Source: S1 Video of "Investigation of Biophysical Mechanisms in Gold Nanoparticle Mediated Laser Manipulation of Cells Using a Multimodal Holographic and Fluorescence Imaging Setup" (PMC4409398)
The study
The authors attach 200 nm gold nanoparticles unspecifically to cultured canine ZMTH3 cells, irradiate them with weakly focused 532 nm, 850 ps laser pulses, and study how whole cells respond, using digital holography and fluorescence imaging.

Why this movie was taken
It compares two laser doses, both with 40 ms irradiation time: 15 mJ/cm2 (left panel) and 41 mJ/cm2 (right panel), one cell in each. These are label-free quantitative phase images from off-axis digital holography (63x objective). Colour runs from blue (0) through grey to red (255); higher phase means a longer optical path, which depends on both cell thickness and refractive index. The printed clock runs from 0.00 to 64.35 s, with about 1.65 s between the 40 frames. In the methods, irradiation comes about 1 s after capture starts; the clock's zero is probably capture start, but this is not stated. Scale bar 20 µm.

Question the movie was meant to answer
Do the phase signal and the outline of a cell change in the first minute after irradiation, and does this depend on the laser dose?

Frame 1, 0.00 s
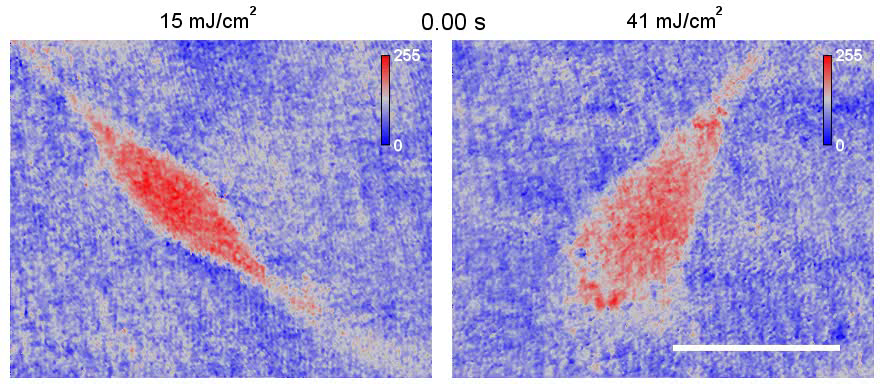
These are two living, adherent canine ZMTH3 cells, each held in shape by its actin cytoskeleton and adhesions and enclosed by a plasma membrane that keeps protein in and, with the ion pumps, sets cell volume. Integrated phase largely tracks dry mass, because proteins raise the refractive index above that of the medium, while local phase also depends on thickness. The gold particles sit unspecifically on the cells and are not resolved here. In related work, pulsed heating of such particles, with or without vapour bubbles, opens the nearby membrane, letting water and ions, including calcium, in and cytosol out. The experiment asks whether each cell then swells, contracts or loses material, and whether dose decides which.

At 0.00 s both cells are probably not yet irradiated, so this is the baseline. The low-dose cell is a slender spindle with a compact, high-phase body, probably thickest around the nucleus, tapering into thin processes at both ends. The high-dose cell is spread wider, with lower, patchier phase, one long process, and dense clumps at its broad end, perhaps ruffles or gathered organelles, beside a faint, thin lamella. Both outlines look continuous, without blebs. Since the cells differ already, each is best compared with its own start.

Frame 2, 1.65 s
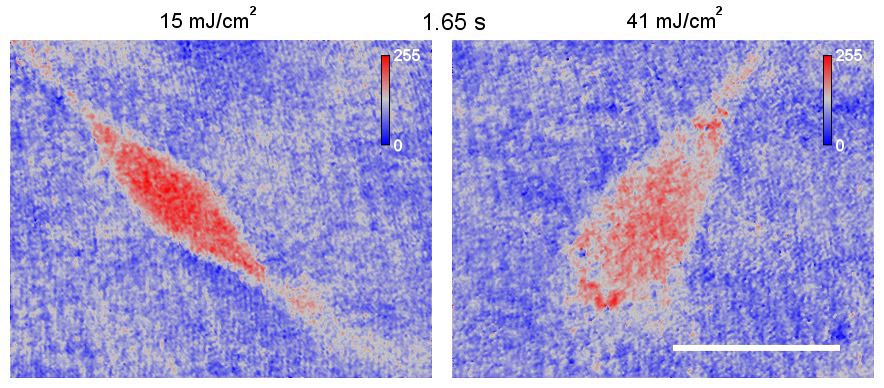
The high-dose cell may already be losing material, and perhaps taking up water, through a leaky membrane, while the low-dose cell holds its state. If the clock starts at capture, the 40 ms irradiation probably fell within this interval. In the 41 mJ/cm2 cell, displayed phase above background falls by about a tenth in the central body and by about 7% over the whole cell, although the first frame is stored more coarsely, so the size of this step is approximate. The straight flank near the process also moves outward by up to 0.8 µm. Swelling lowers local phase by dilution in stressed neurons (PMC3269420), but dilution or spreading alone should roughly conserve the whole-cell sum, so part of the drop fits soluble protein escaping. Few holes may be enough: about six particles per ZMTH3 cell were optimal for delivery in related work (PMC3594183). The broad-end clumps and the dense patch at the base of the process stay in place. Particle heat should have dissipated well before this frame.

The 15 mJ/cm2 cell keeps its spindle shape and its whole-cell phase within about 1%, so no leak, swelling or contraction is evident. With one step, the high-dose drop still needs later frames; a sustained decline would support leakage.

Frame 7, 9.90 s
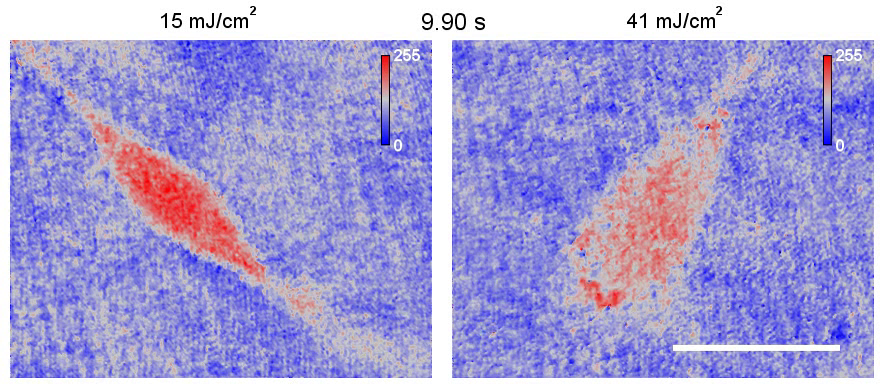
The high-dose cell keeps losing phase, which makes a measurement fluctuation less likely and supports a slow escape of soluble cytosol through membrane that has not fully resealed. Across these 8 s its whole-cell phase falls from about 93% to 88% of the starting value. The middle and broad-end side of the body, the neck and the long process each fade by roughly a tenth or more, while the upper body toward the process, the two flanks and the dense broad-end clumps hold their signal better. Thin processes have more membrane per volume and so could empty quickly, whereas organelles or a nucleus would be retained, but no nucleus is identified here. Phase also rises slightly just outside both flanks near the process, so a little of the central drop may be contents spreading sideways rather than leaving. The outline otherwise stays put, with no blebs or retraction, so cytoskeleton and adhesions still hold the shape.

The low-dose cell keeps its dense body and spindle shape, so any pores there are too few, too small or too brief to cause a visible loss. In other cells, calcium entry triggers membrane repair within seconds to minutes; a levelling of the high-dose decline would fit that.

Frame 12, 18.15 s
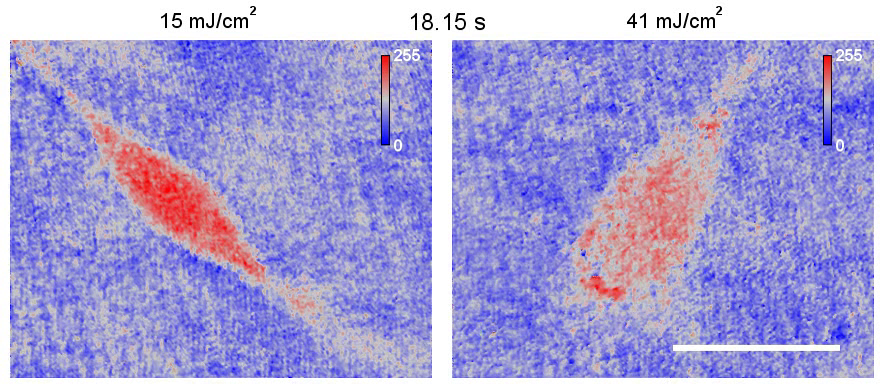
The high-dose cell is now drawing its broad end inward, probably an actomyosin response on top of the earlier loss of material. The dense clumps there shift roughly 1 µm toward the cell body over these 8 s and merge from a stepped shape into a more compact band, while the nearby flank corner pulls in slightly. The shift builds up over successive frames in one direction, so it is not flicker. Faint lamella remains beyond the clumps, which suggests that cortex, a ruffle or organelles are being pulled inward while the thin edge stays attached. Calcium entering through pores could activate myosin this way, but calcium is not measured here.

The central body changes little in phase, and the neck and process stay in place, so the loss has slowed markedly. That fits partial resealing, although depletion of the mobile protein would also level the signal.

The low-dose cell shows no comparable contraction or phase loss.

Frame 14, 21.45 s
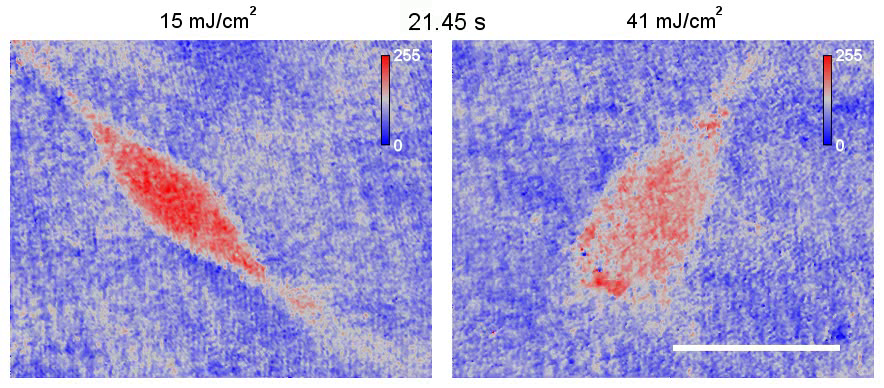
The high-dose cell is still drawing in its broad end, probably by the same actomyosin pull, and the dense material there is being gathered as well as moved. Over these 3.3 s the band shifts only about half a micrometre further toward the cell body and thickens from a strip into a compact wedge. Its high phase persists as it reshapes, which fits cortex, ruffle membrane or organelles being packed together rather than leaking out. Folding or local thickening of the edge would look the same, because phase cannot separate thickness from density.

The other end of the body is changing too: its shoulder beside the process, on the side of the flank clump, now stands up to 1.3 µm further out and has gained phase. The stored video renews its fine detail at 19.80 s, so some of this bulging may have happened a few seconds earlier. Water entry through pores could widen the body, and contraction at the broad end could push cytoplasm toward the shoulder; a simple leak would do neither. The central body shows no further clear loss in this interval, and the neck and long process stay in place.

The low-dose cell keeps its outline and dense body, so it shows none of these responses.

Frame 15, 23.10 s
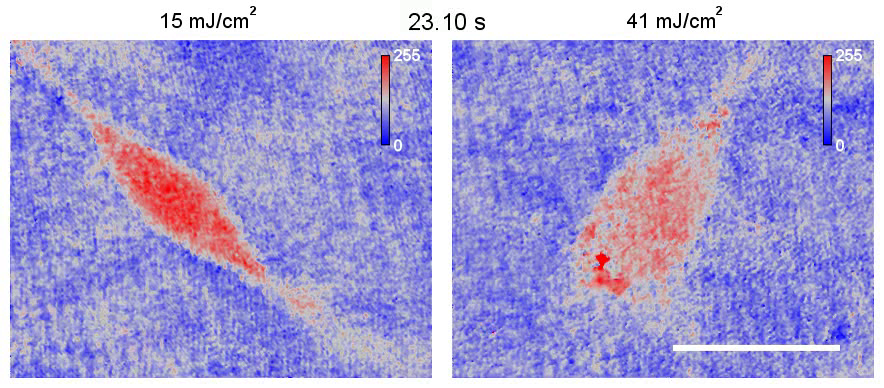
The high-dose cell keeps drawing in its broad end: the outer margin of the wedge moves about a quarter of a micrometre further toward the cell body in this 1.65 s step. That is the same pace, about 0.15 µm/s, as over the preceding several seconds, as expected from a steady pull rather than a series of jerks.

The cell probably did not gain material, although a small patch of saturated phase now sits just inside the wedge. The patch is 1 to 1.5 µm across, sharp-edged and near the top of the scale, and it appears within one step while the neighbouring cytoplasm loses no matching signal. Packed organelles or a folding ruffle should build up more gradually, as the wedge did, so a local phase-unwrapping error is more likely. Such errors favour steep or scattering regions, so the contracting edge may have become rough or sharply folded here, but that is a guess.

The widened shoulder, central body, neck and process hold their places and phase, so no renewed leakage is evident. The low-dose cell is likewise unchanged.

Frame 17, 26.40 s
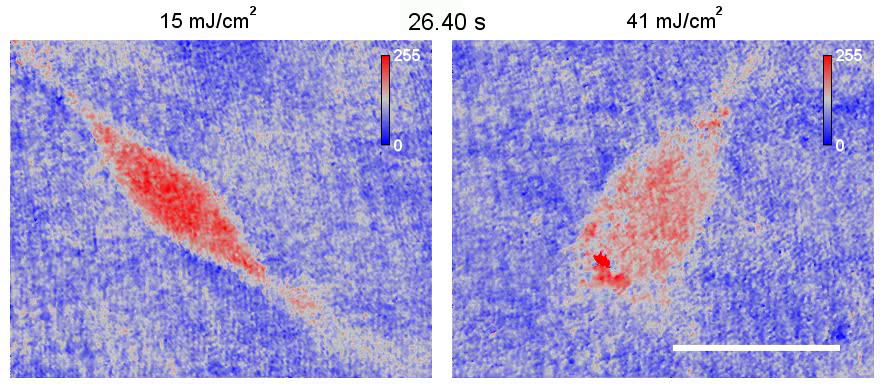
The high-dose cell goes on pulling its broad end inward at the same steady pace, which fits continued actomyosin tension. Over these 3.3 s both the outer and the inner edge of the dense wedge move about half a micrometre toward the cell body. The wedge is therefore mainly sliding as one piece rather than growing on its inner side; cortex, ruffle membrane and any trapped organelles travel together. Its advance also closes the gap that separated it from the saturated patch.

That patch nearly vanishes at 24.75 s and returns in altered shape by 26.40 s. Dry mass could not plausibly leave and re-enter so fast, so this strengthens the case for an unwrapping error, and part of the apparent filling nearby may be unreliable phase.

The shoulder beside the process stays widened, and the central body, neck and process show no clear further loss. The low-dose cell remains unchanged in shape and phase.

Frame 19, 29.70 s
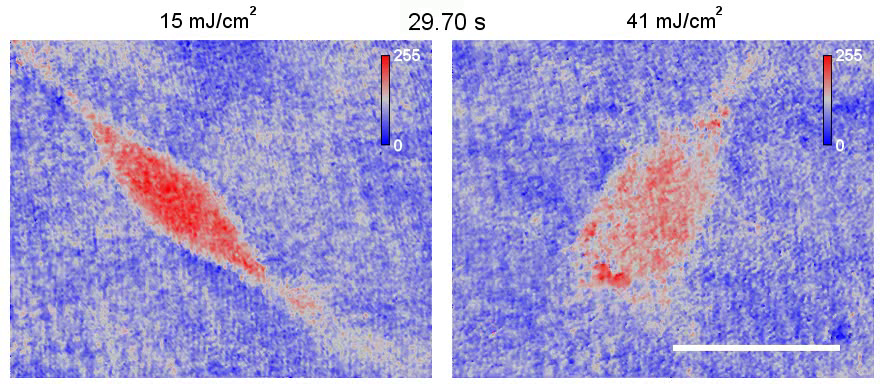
The high-dose cell's inward pull comes to a halt: the broad end's outer margin, which had been receding at about 0.15 µm/s, moves only about 0.1 µm in these 3.3 s. Resistance from adhesions or packed material, or fading myosin activity, could stop it. The saturated patch is gone within one 1.65 s step and stays absent at 29.70 s, yet the dense wedge beside it remains as two joined lobes in nearly the same place, so the gathered cortex, ruffle membrane or organelles are real. The patch's loss, with no matching gain elsewhere, again points to an unwrapping error rather than escaping material.

The shoulder beside the process still fills, its edge moving out another quarter of a micrometre while the central body pales slightly. This fits contents spreading or water entering in the widened region, because whole-cell phase stays about level. The neck and process keep their positions.

The low-dose cell is unchanged, still without visible contraction, swelling or material loss.

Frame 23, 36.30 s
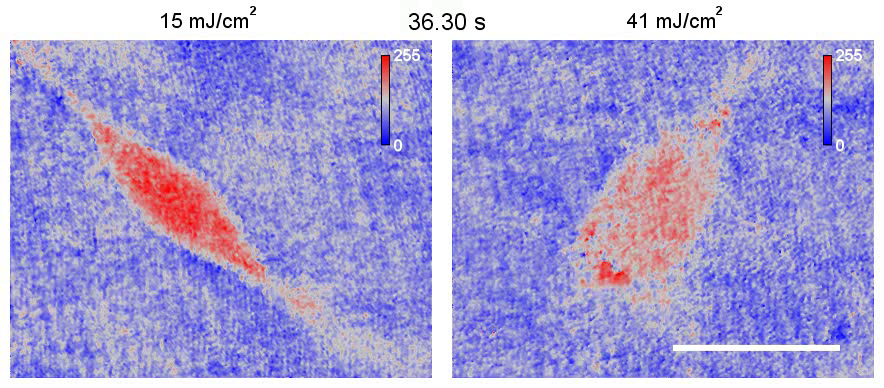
The high-dose cell has nearly stopped moving its broad end, so the pull is now balanced by adhesions or packed material, or has died away. Over these 6.6 s the two joined lobes draw together into a blockier mass, but its outer margin advances by only about 0.1 µm, at the limit of what can be followed. Very high phase lies beside very low points on its inner side, so that part again looks like an unwrapping error rather than added mass. Its recurrence at one site suggests persistently steep or rough cortex there, which is a guess.

The shoulder beside the process stays widened and keeps its gained phase while the middle of the body pales slightly. Whole-cell phase has changed little since 18.15 s, which argues against continuing rapid leakage but cannot separate resealing from depletion of mobile protein, and a slow loss would still be hard to see. The process and the faint lamella beyond the mass keep their places, and no blebs appear.

The low-dose cell keeps the same edge and dense body, so it shows no delayed response so far.

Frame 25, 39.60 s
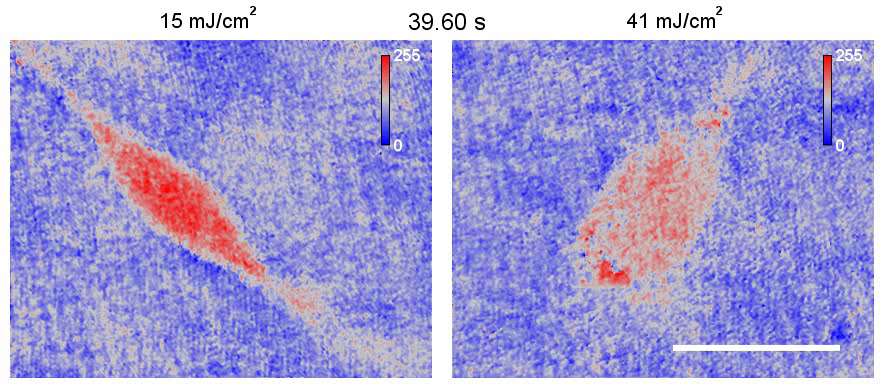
The high-dose cell is still losing phase, slowly: its whole-cell signal, which had hovered near 86% of the start, is now about 82%, mainly because the body has become paler. The video stores fresh fine detail at 39.60 s, so this drop had probably built up gradually; compared with 19.80 s, when the detail was last renewed, the loss is about 4% of the starting signal. A slow leak through a few persistent holes, or delayed release of less mobile protein, would fit, so the membrane cannot be assumed to have resealed. The widened shoulder keeps its place and phase, while the gathered mass keeps its outer margin, so the proposed actomyosin pull has stalled. Very low points still cut into the mass's inner side, where phase remains unreliable. The neck and process hold their positions, as expected if adhesions remain intact.

The 15 mJ/cm2 cell keeps its outline, fine side projection and whole-cell phase within about 1%. Small texture changes there in the last step occur across the cell-free background too and come from the same renewal of stored detail, so they do not indicate leakage.

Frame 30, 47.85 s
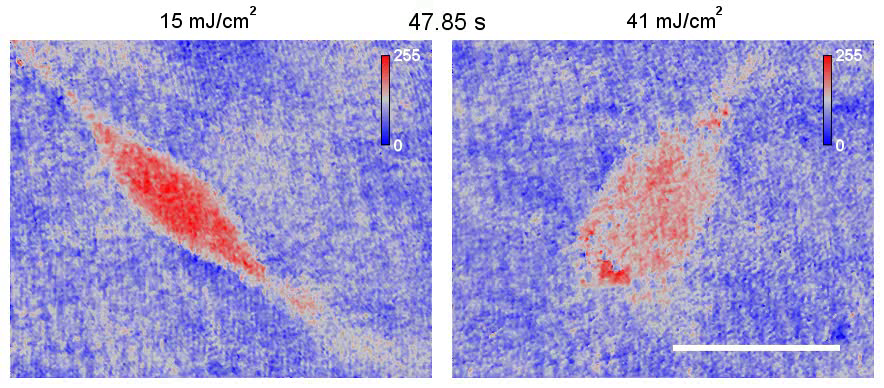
Neither cell shows a clear new response over these 8 s, so each probably keeps the state it had already reached. The 15 mJ/cm2 cell holds its spindle outline, dense body and side projection, and its whole-cell phase stays within about 1% of the start.

The 41 mJ/cm2 cell stays pale and mottled at a little over four fifths of its starting phase, with no change larger than the measurement scatter of about 2%. A loss as slow as the one before would be hard to see in so short a span. The shoulder beside the process remains widened, and the neck and process keep their places, as expected if adhesions hold. The gathered mass changes only on the inner, unreliable side, while its outer margin stays within about 0.1 µm, so the proposed actomyosin pull has not resumed. Phase does not recover either. Resealing alone would stop further loss, but replacing lost protein would need synthesis, which is far slower than this movie.

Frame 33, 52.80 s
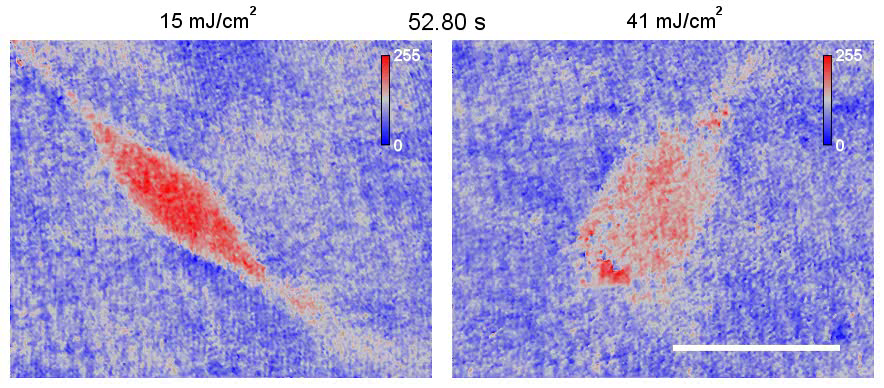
Neither cell visibly changes state over these 5 s, so the dose difference established earlier simply persists. The 15 mJ/cm2 cell keeps its dense body, tapered processes and fine side projection, with whole-cell phase steady within about 1%, so it shows no delayed leakage, swelling or contraction.

The 41 mJ/cm2 cell stays pale and mottled, with its neck and process in place, the outer margin of its gathered mass stationary and no blebs. Its body near the process remains about 40% wider than at the start, without widening further. In other cells, pores that pass ions but trap protein let water in osmotically, so some water entry through such pores is compatible with this shape, although flattening or cytoplasm pushed from the contracted end could also widen it. A halt in widening fits resealing, larger holes that pass protein and relieve the osmotic drive, or restraint by the cytoskeleton. Phase alone cannot tell whether this cell has recovered or remains permeable.

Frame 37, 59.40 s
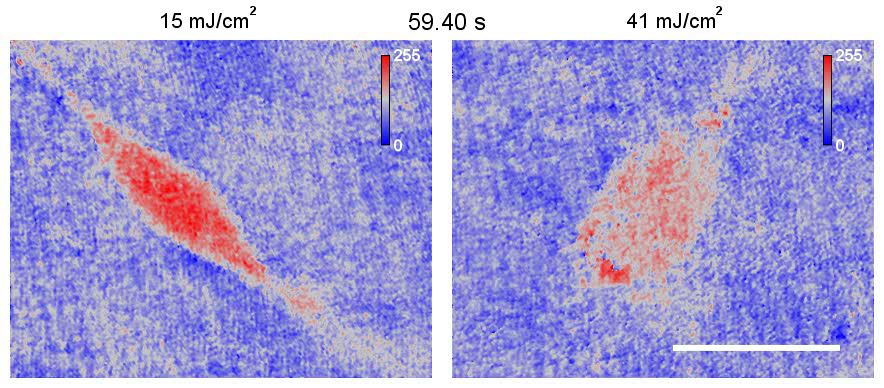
The high-dose cell is still losing phase slowly. Its whole-cell signal is now just under 80% of the start, compared with about 82% at 39.60 s, and the body is paler. Part of the visible step at 59.40 s comes from the video renewing its fine detail, so the fall is better read as gradual, roughly 2 to 4% of the starting signal in 20 s. Continued escape through holes that have not sealed, or slow release of bound protein, would fit. In gold-particle-porated HeLa cells, resealing took about 29 to 164 s, longer at higher fluence (PMC10308995), so a leak at this time is plausible. The widened shoulder, gathered mass, neck and process stay in place.

The low-dose cell's steady phase and outline rule out a loss of dry mass above about 2% or a visible contraction. A few brief pores could admit calcium or small molecules and reseal without measurably changing its optical path. Its membrane may therefore have been untouched or only mildly permeabilised, and a calcium or dye-uptake signal would be needed to tell which.

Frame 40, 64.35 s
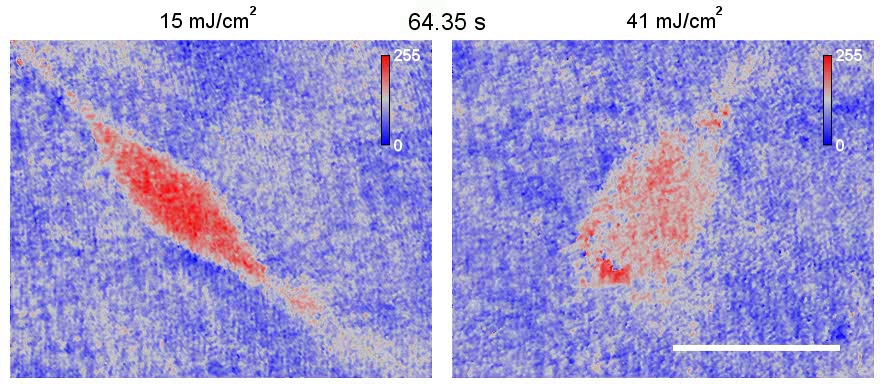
Neither cell visibly changes state over these last 5 s. The 15 mJ/cm2 cell ends the minute with its dense body, side projection, tapered processes and whole-cell phase as at the start. The 41 mJ/cm2 cell stays pale at just under 80% of its starting phase, with its shoulder still widened and its gathered mass, neck and process in place. Phase does not rebound from 59.40 s, which supports a real slow loss up to then.

The high-dose cell's order of events is informative: more than half the phase loss came within about 10 s, before the broad end was pulled in at a steady pace between about 11 and 26 s, and the body had begun to widen by 1.65 s. That fits early pores passing protein and water, followed by a calcium-triggered contraction. In the study's companion calcium movie, at an intermediate dose, Fluo-4 rises within a second of irradiation and has largely fallen by about 35 s, so calcium could come early enough, though it was not measured in this cell. The contrast agrees with a dose effect, but with one cell per dose it cannot prove one: particle number may differ, and the spread cell's larger surface for its volume could itself favour loss. Survival and resealing also remain undecided.

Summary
An adherent cell's membrane retains protein and controls volume, while its actomyosin cortex and adhesions set its shape. Gold particles heated by laser pulses can perforate that membrane, and integrated phase then roughly reports the dry mass that remains.

The 15 mJ/cm2 cell kept its spindle outline, dense body and whole-cell phase within about 1% from 0.00 to 64.35 s. The 41 mJ/cm2 cell probably lost soluble cytosol: its whole-cell phase fell by about 7% by 1.65 s, 12% by 9.90 s and 14% by 18.15 s, then more slowly to just over 20% by the end. Its body near the process widened by about 40%, beginning by 1.65 s and mostly complete by 29.70 s, which fits water entry, flattening or cytoplasm pushed sideways. Dense material at its broad end moved inward by about 3 µm, at a steady 0.15 µm/s between about 11 and 26 s, probably through an actomyosin pull, then stopped. The process stayed in place and no blebs appeared.

The high-dose phase did not recover, and it was still drifting down between about 40 and 60 s, so complete early resealing is unlikely but not excluded.

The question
The movie answers this partly. In the 41 mJ/cm2 cell, phase falls fast at first and slowly later, and the outline changes at both ends of the body: the part near the process widens, from about 8.5 to 11.8 µm, while the broad end retracts. The 15 mJ/cm2 cell shows no clear change in phase or outline in the same frames. The contrast fits a dose effect but cannot prove one, because there is one cell per dose, the cells differ in starting shape, and particle number is unknown. There is probably only one frame before irradiation, and the video renews its fine detail only every 20 s or so, so the timing of slow changes is uncertain. Low-dose changes below 1 to 2% would be hidden.

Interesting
First, in the high-dose cell more than half of the phase loss precedes the local contraction. Leakage may come first, with calcium entry activating myosin later. In the study's companion calcium movie, Fluo-4 rises within a second of irradiation at 27 mJ/cm2, whereas this pull starts only after about 10 s. In many mammalian cell types calcium influx also dismantles cortical actin within seconds and the change reverses in minutes (PMC5140269), which could loosen the edge or let the flanks bulge. I am fairly sure of the order but unsure of the cause. Calcium imaging alongside phase, with calcium-free medium or a myosin inhibitor, would test it.

Second, the body widens while its middle loses the most phase. Swelling with leakage, flattening, or contraction pushing cytoplasm from the broad end could each do this. The widening is clear, but its cause is a guess. Confocal height measurements with a soluble fluorescent protein would separate volume gain from spreading and from loss.

Third, only the broad end contracts, while the process holds its place. Local particle clusters, a ruffling edge or weaker adhesions could explain this. In the companion actin movie at 41 mJ/cm2 and 40 ms, one cell likewise draws in one end over minutes. The asymmetry is clear, but the cause is a guess, and unwrapping errors obscure the inner side of the mass. Mapping particles, actin and paxillin in many cells would test it.

